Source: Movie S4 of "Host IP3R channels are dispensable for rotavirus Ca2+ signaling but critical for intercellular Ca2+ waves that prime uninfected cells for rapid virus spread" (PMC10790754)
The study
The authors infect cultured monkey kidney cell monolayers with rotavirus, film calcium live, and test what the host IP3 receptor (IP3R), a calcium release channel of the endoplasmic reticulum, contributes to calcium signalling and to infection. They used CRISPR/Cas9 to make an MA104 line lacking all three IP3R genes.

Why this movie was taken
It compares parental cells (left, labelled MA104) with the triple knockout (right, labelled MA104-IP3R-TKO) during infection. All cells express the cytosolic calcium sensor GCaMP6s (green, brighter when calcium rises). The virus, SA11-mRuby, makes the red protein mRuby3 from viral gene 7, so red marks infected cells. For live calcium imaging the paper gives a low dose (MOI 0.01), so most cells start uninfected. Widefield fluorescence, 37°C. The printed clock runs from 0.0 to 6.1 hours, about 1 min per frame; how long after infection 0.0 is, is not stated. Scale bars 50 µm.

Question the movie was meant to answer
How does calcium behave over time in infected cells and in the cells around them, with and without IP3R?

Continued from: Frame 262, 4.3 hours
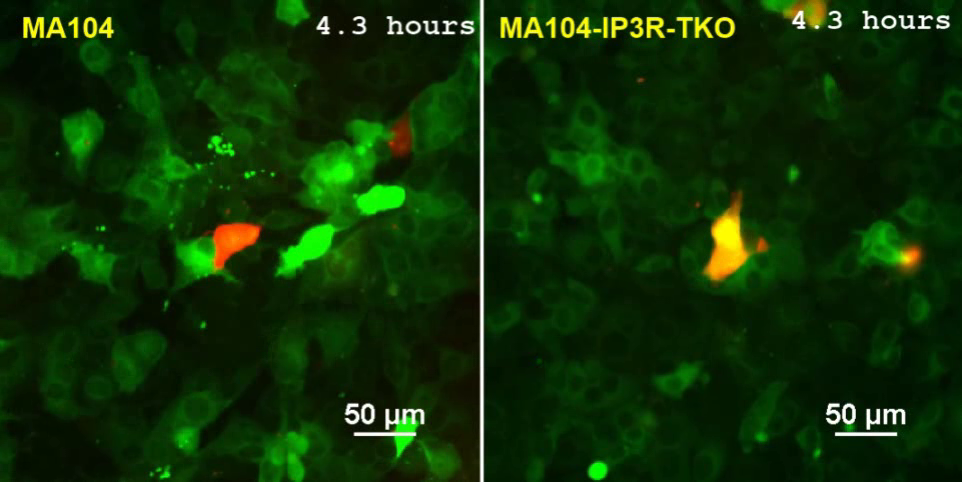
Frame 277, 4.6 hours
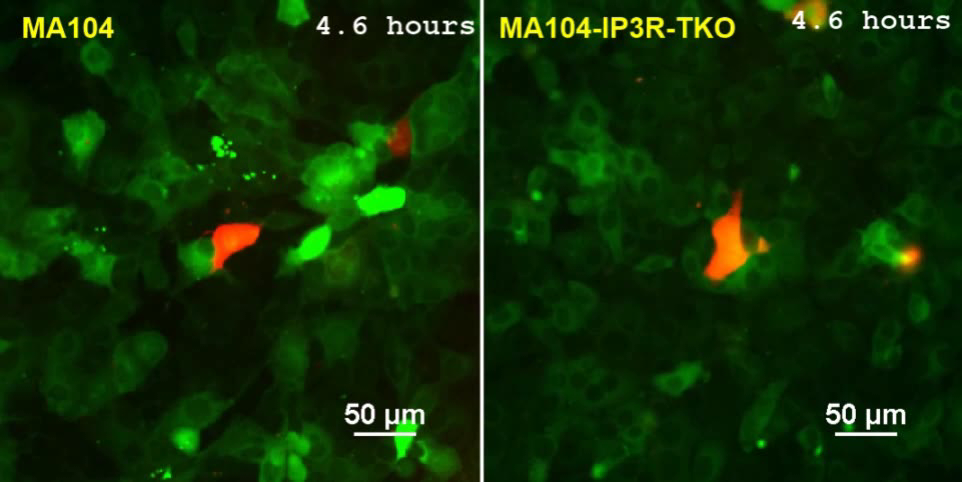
The parental response around the infected cell grows within a minute into a broad wave. Just after 4.3 hours mRuby-negative cells on all sides fire out to roughly 180 µm, covering almost half the field, with the infected cell strongly raised; the following minute all are dim. ADP spreading outward and opening IP3R fits this sequence from a few adjacent cells to the whole surround. Three minutes after the wave a weaker, patchy response includes the touching neighbour and some cells up to about 190 µm away, so several cells can fire twice in quick succession. Near 4.5 hours the elongated mRuby-negative cell flares with the infected cell low, so this may be its own activity. At about 4.6 hours another patchy response accompanies a modest rise in the infected cell, then clears.

In the knockout, the infected cell's upper and central parts stay at a high level for about six minutes near 4.5 hours, then fall by 4.6, again with silent neighbours. Leak and entry probably outpaced clearance for that time. Its small mRuby-positive projection brightens as the cell body falls, so it may be a separate infected cell. A distant, rounded mRuby-negative knockout cell loses its high signal within minutes, through calcium clearance, lysis or detachment.

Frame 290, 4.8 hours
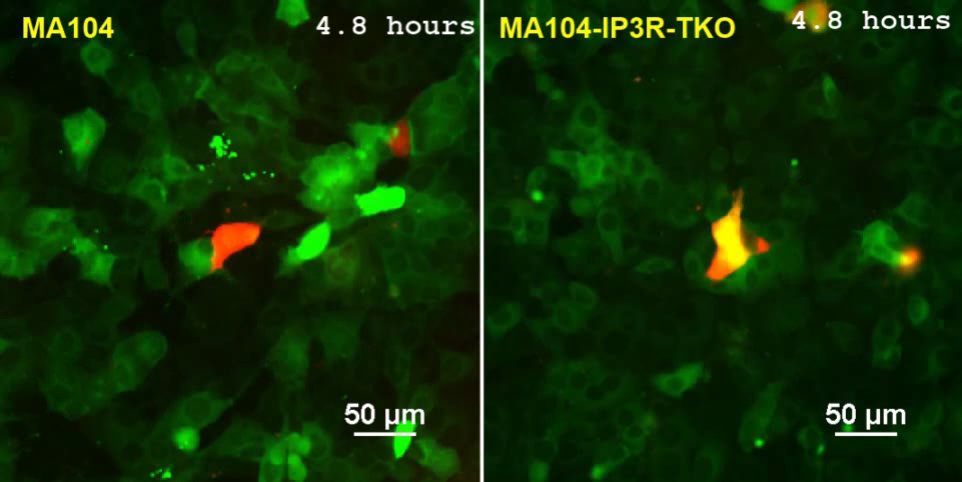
The knockout's infected cell fires several large calcium rises in quick succession, confirming that rapid IP3R-independent signalling persists with infection. Near 4.6 hours calcium climbs first in its lower central part, and fills the body within about two minutes. It dips, fills again near 4.7, falls for several minutes, then surges twice more by 4.8 hours, the last time strongest in the centre and upper part. Alternating entry or NSP4 leak and pump clearance could drive this, but the frames cannot identify the calcium source, and two abutting infected cells could give a similar pattern. The small mRuby-positive projection brightens with only one of these surges, so whether it is a separate cell remains open.

No wave follows. A small mRuby-negative knockout body roughly 80 µm away shrinks, perhaps blebbing or detaching.

The parental infected cell stays mostly low and the monolayer shows no wave. One mRuby-negative cell about 190 µm away flares for a minute or two near 4.7 hours, probably independently. Just before the end calcium rises modestly in the infected cell and the neighbour touching it flares to its margins, then both fall within a minute, a release too small or too directed to reach other cells.

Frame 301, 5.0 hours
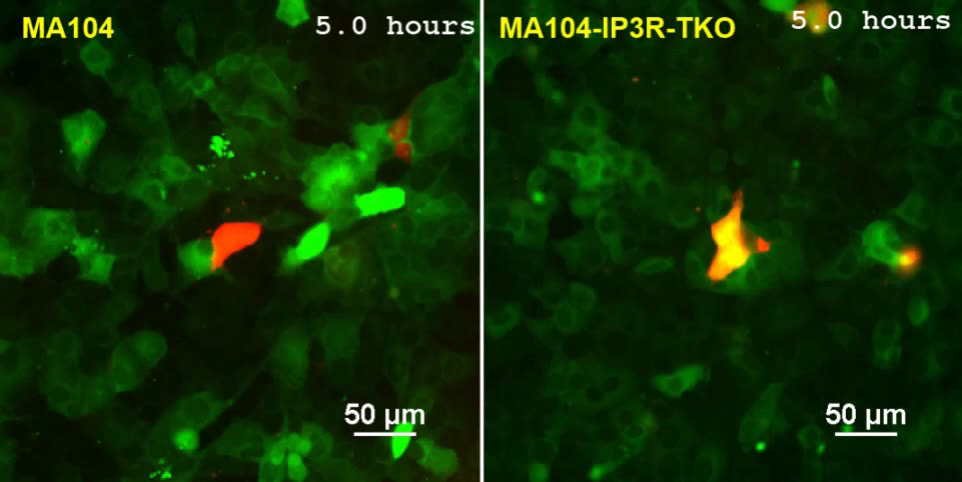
The parental monolayer fires a broad wave at 4.8 hours and then falls silent. About two minutes after the touching neighbour flared alone, mRuby-negative cells out to roughly 185 µm respond over about a third of the field, and all are dim in the next frame. The infected cell is only moderately raised as this happens, so again wave reach does not follow its cytosolic calcium closely. The preceding local flare may mark the start of ADP release, but another cell could have started the wave. For the rest of the interval the infected cell shows mainly mRuby and its neighbours stay quiet, apart from a small distant flare near 4.9 hours.

The second parental mRuby-positive cell, beside the bright cluster, changes shape: by 5.0 hours its compact body has narrowed in the middle into two unequal lobes. Division, retraction, blebbing or a neighbour's process crossing it could explain this.

In the knockout, the infected cell's calcium falls within about two minutes, rebounds by 4.9 hours and then stays raised to 5.0, with shallow fluctuations. IP3R-independent leak and entry probably keep closer pace with clearance here, yet the surrounding mRuby-negative cells remain silent.

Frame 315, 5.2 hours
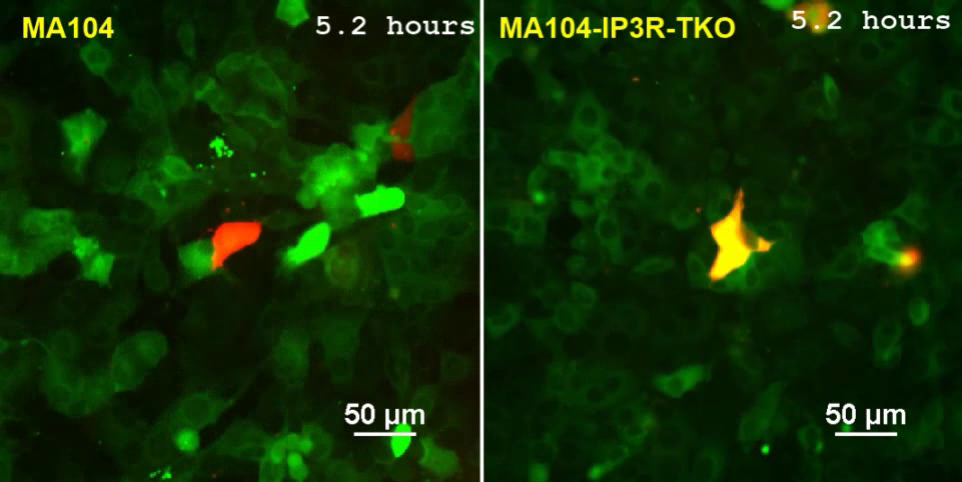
The parental monolayer becomes active again around the infected cell. A wave at 5.0 hours reaches about 125 µm with that cell clearly raised, and clears within a minute. After some ten quiet minutes, calcium rises in the infected cell near 5.2 hours and the touching neighbour and other cells within about 120 µm respond. All fall the following minute, then the infected cell peaks higher and a larger wave lights nearly 40% of the field out to roughly 170 µm. Neighbours that fire twice in two minutes still hold releasable ER calcium, and the larger second wave suggests more ADP was released. The second mRuby-positive cell's two lobes lengthen but remain joined only by the narrow waist, so it has neither fragmented nor regained its compact shape.

The knockout's infected cell returns to deep fluctuations. Its calcium drops within about two minutes and fills the body again by 5.1 hours. Then upper and lower parts alternate, the upper staying bright as the lower clears, the lower rising next, and the upper last, before the whole body is bright at 5.2 hours. Local entry or NSP4 leak could produce this, although two abutting infected cells cycling out of step could too. The mRuby-positive projection brightens with the last surge. Neighbours stay silent.

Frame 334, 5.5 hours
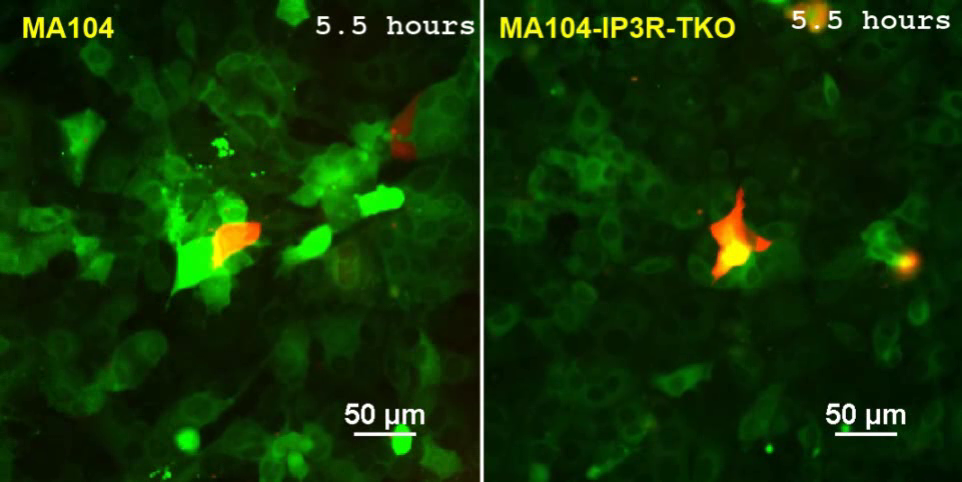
The parental infected cell ends a pause of nearly 20 minutes with a local burst around it, so its neighbours are still able to respond. Its calcium rises faintly in the centre near 5.3 hours without recruiting anyone. It then stays low until, just before 5.5 hours, calcium climbs in the infected cell, most strongly on the side facing the touching neighbour. That neighbour flares to its pointed margins, and a ring of mRuby-negative cells lights up within roughly 75 µm, while the elongated cell stays unchanged. ADP acting through IP3R in the nearest cells would fit; this could be a small release or an early wave, and which cell fired first is unresolved.

The knockout's infected cell spikes again twice within a few minutes near 5.3 hours, then fluctuates at a lower level for about ten minutes. Late in the interval its upper part is briefly the only bright region, and by 5.5 hours only its lower central region is high, which keeps both local entry or leak and a second abutting infected cell plausible. Its neighbours remain silent.

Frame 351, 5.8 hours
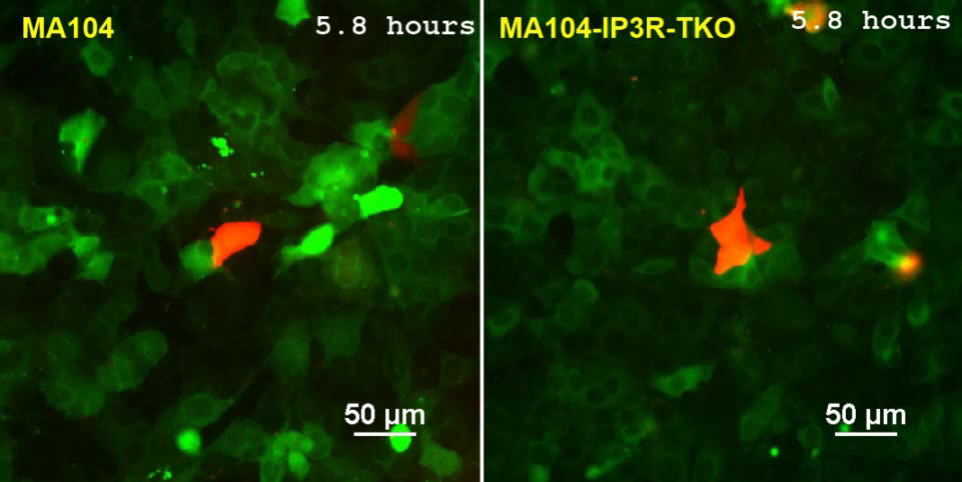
The parental monolayer's local burst at 5.5 hours turns out to be the start of a wave. A minute later scattered mRuby-negative cells as far as about 200 µm away are raised, including the elongated cell and part of the bright cluster, and then all are dim. Growth from a near ring to distant cells fits ADP spreading outward from the infected cell, with patchy responses where receptors or stores differ. A few cells, some of them distant, flare near 5.6 hours with the infected cell only slightly raised.

The monolayer then rests until 5.8 hours, when the elongated cell flares first. In the next minute calcium rises strongly in the infected cell and in mRuby-negative cells around it, out to roughly 115 µm. These clear within a minute, and a minute later a far larger wave lights more than 60% of the field, out to nearly 200 µm. Everything is dim again by the following frame. One infected cell's surroundings can thus go from a modest to a near-maximal response within two minutes, so late infection has not exhausted either release or response.

The knockout's infected cell falls, peaks again near 5.7 and 5.8 hours, then clears. Its neighbours stay silent, so IP3R-independent signalling continues without a wave.

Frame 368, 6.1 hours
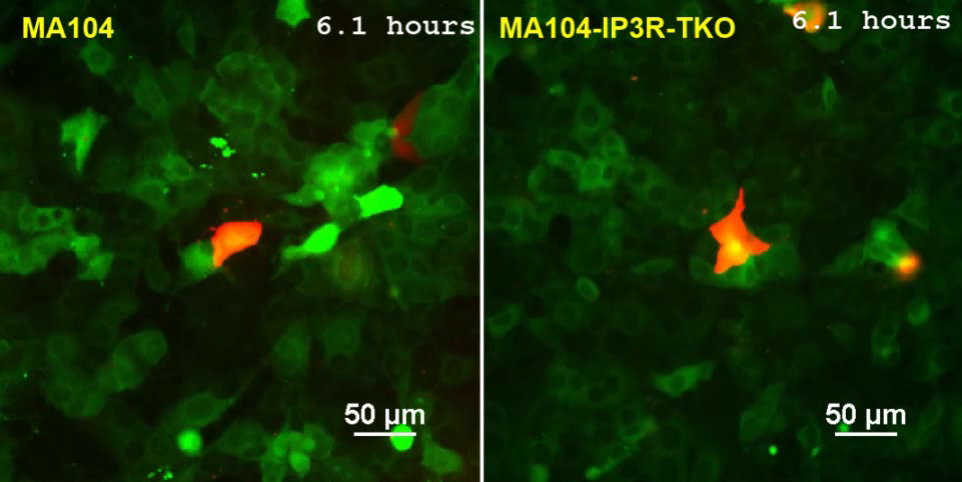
The parental infected cell raises its calcium unevenly without starting a wave. Just after 5.8 hours the elongated cell facing it and a few cells far off flare separately, perhaps independently. Near 6.0 hours calcium rises in the infected cell and only the neighbour touching it flares clearly, out to its margins, with a faint response in the elongated cell. A second, slower rise in the infected cell's centre near 6.1 hours recruits no one and eases slightly. The cell may have released too little ADP, or the 5.8-hour wave may have left neighbours temporarily refractory.

In the knockout, the infected cell surges again by 5.9 hours and stays high through most of the next ten minutes before declining. A central region clears last, as local NSP4 leak, continued entry or a second abutting infected cell could explain. Its mRuby-negative neighbours stay silent.

Across the movie, infected cells keep signalling without IP3R, but broad waves appear only in the parental monolayer. This supports IP3R being needed for intercellular spread, although with so few infected cells, differences in ADP release remain possible from this movie alone.

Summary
Rotavirus-infected cells produce repeated calcium spikes, probably when NSP4 leak and plasma-membrane entry temporarily exceed pump clearance; in earlier work such spikes came mainly from ER release and weakened when Orai1 was blocked [PMC6658527]. In the parental monolayer, one central infected cell spikes alone at first. From 1.0 hours it is surrounded by about 37 separate responses, 23 of which light more than a fifth of the field. They crowd between 1.0 and 2.0 hours and recur to 5.8, with large waves near 1.3, 1.6, 1.8, 2.0, 2.5, 2.8, 3.1, 4.4, 5.2 and 5.8. The biggest, at 3.1 hours, covers about three quarters of the field. mRuby-negative neighbours usually respond and recover within a minute or two, often out to 150–200 µm, and several waves visibly grow outward. This fits ADP released by infected cells acting through P2Y1, IP3 and IP3R [PMC11740935], though the movie shows none of these molecules. Smaller bursts recruit only close neighbours, as at 2.7, 4.1 and 6.0 hours.

In the knockout, a strongly mRuby-positive cell spikes every few minutes from the start, rounds by 2.0 hours, holds high calcium from 2.7, then swells and is probably lost by lysis or detachment between 3.1 and 3.5. A second cell, faintly mRuby-positive by 2.0 hours, first spikes near 2.35 and continues to the end while mRuby accumulates. Apart from isolated flares in single cells, its neighbours stay silent.

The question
The movie answers it largely. Calcium inside infected cells rises and falls repeatedly without IP3R, in two knockout cells. Calcium around infected cells differs: waves recur in the parental field and none appears in the knockout, even during large infected-cell peaks or the probable lysis. This supports IP3R being needed for intercellular spread. This movie alone cannot say whether knockout neighbours fail to respond or infected cells fail to release ADP. The study's ADP-addition movie helps: added ADP raises calcium across almost all of the parental field and produces no comparable rise in the knockout, so failure to respond is enough to explain the silence, though reduced release is not excluded. In the study's mock-infected movie only small, brief flares occur, so a lone flare need not come from infection. Only about two infected cells per field were followed, their infection stages were unmatched, and one-minute sampling can miss events or peaks.

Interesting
1. Waves become rarer after 2.0 hours while mRuby strengthens, with true pauses near 3.5–3.8 and 5.3–5.5 hours, yet late waves are as broad as early ones. Release may become less frequent rather than weaker, or neighbours may desensitize. Confidence is low, as this is one cell. Test: follow many stage-aligned cells with an extracellular ADP sensor, and add ADP during pauses.

2. Wave reach tracks the infected cell's calcium only loosely (rank correlation about 0.45 over 44 peaks). Very high rises at 2.7 and 4.1 hours recruit only cells within about 90 µm, while moderate ones accompany broad waves at 1.6 and 4.8 hours. Release may need another trigger, or neighbours' readiness may set the reach. Confidence is moderate, since peaks could be missed and the brightest signals saturate. In other work, though, viruses causing more spikes inside infected cells also cause more waves [PMC11740935]. Test: image calcium and ADP together at seconds resolution, and impose calcium rises by uncaging.

3. In the knockout's second infected cell, upper and lower regions often rise separately, with sharp borders (2.35, 3.7, 5.1–5.2 and 5.5 hours). Calcium should even out across one small cell well within a minute, so two abutting infected cells may be likelier than one, but local entry or another release channel is possible. Confidence is low. Test: use a membrane marker with confocal imaging, remove external calcium, and block store-operated entry or ryanodine receptors.

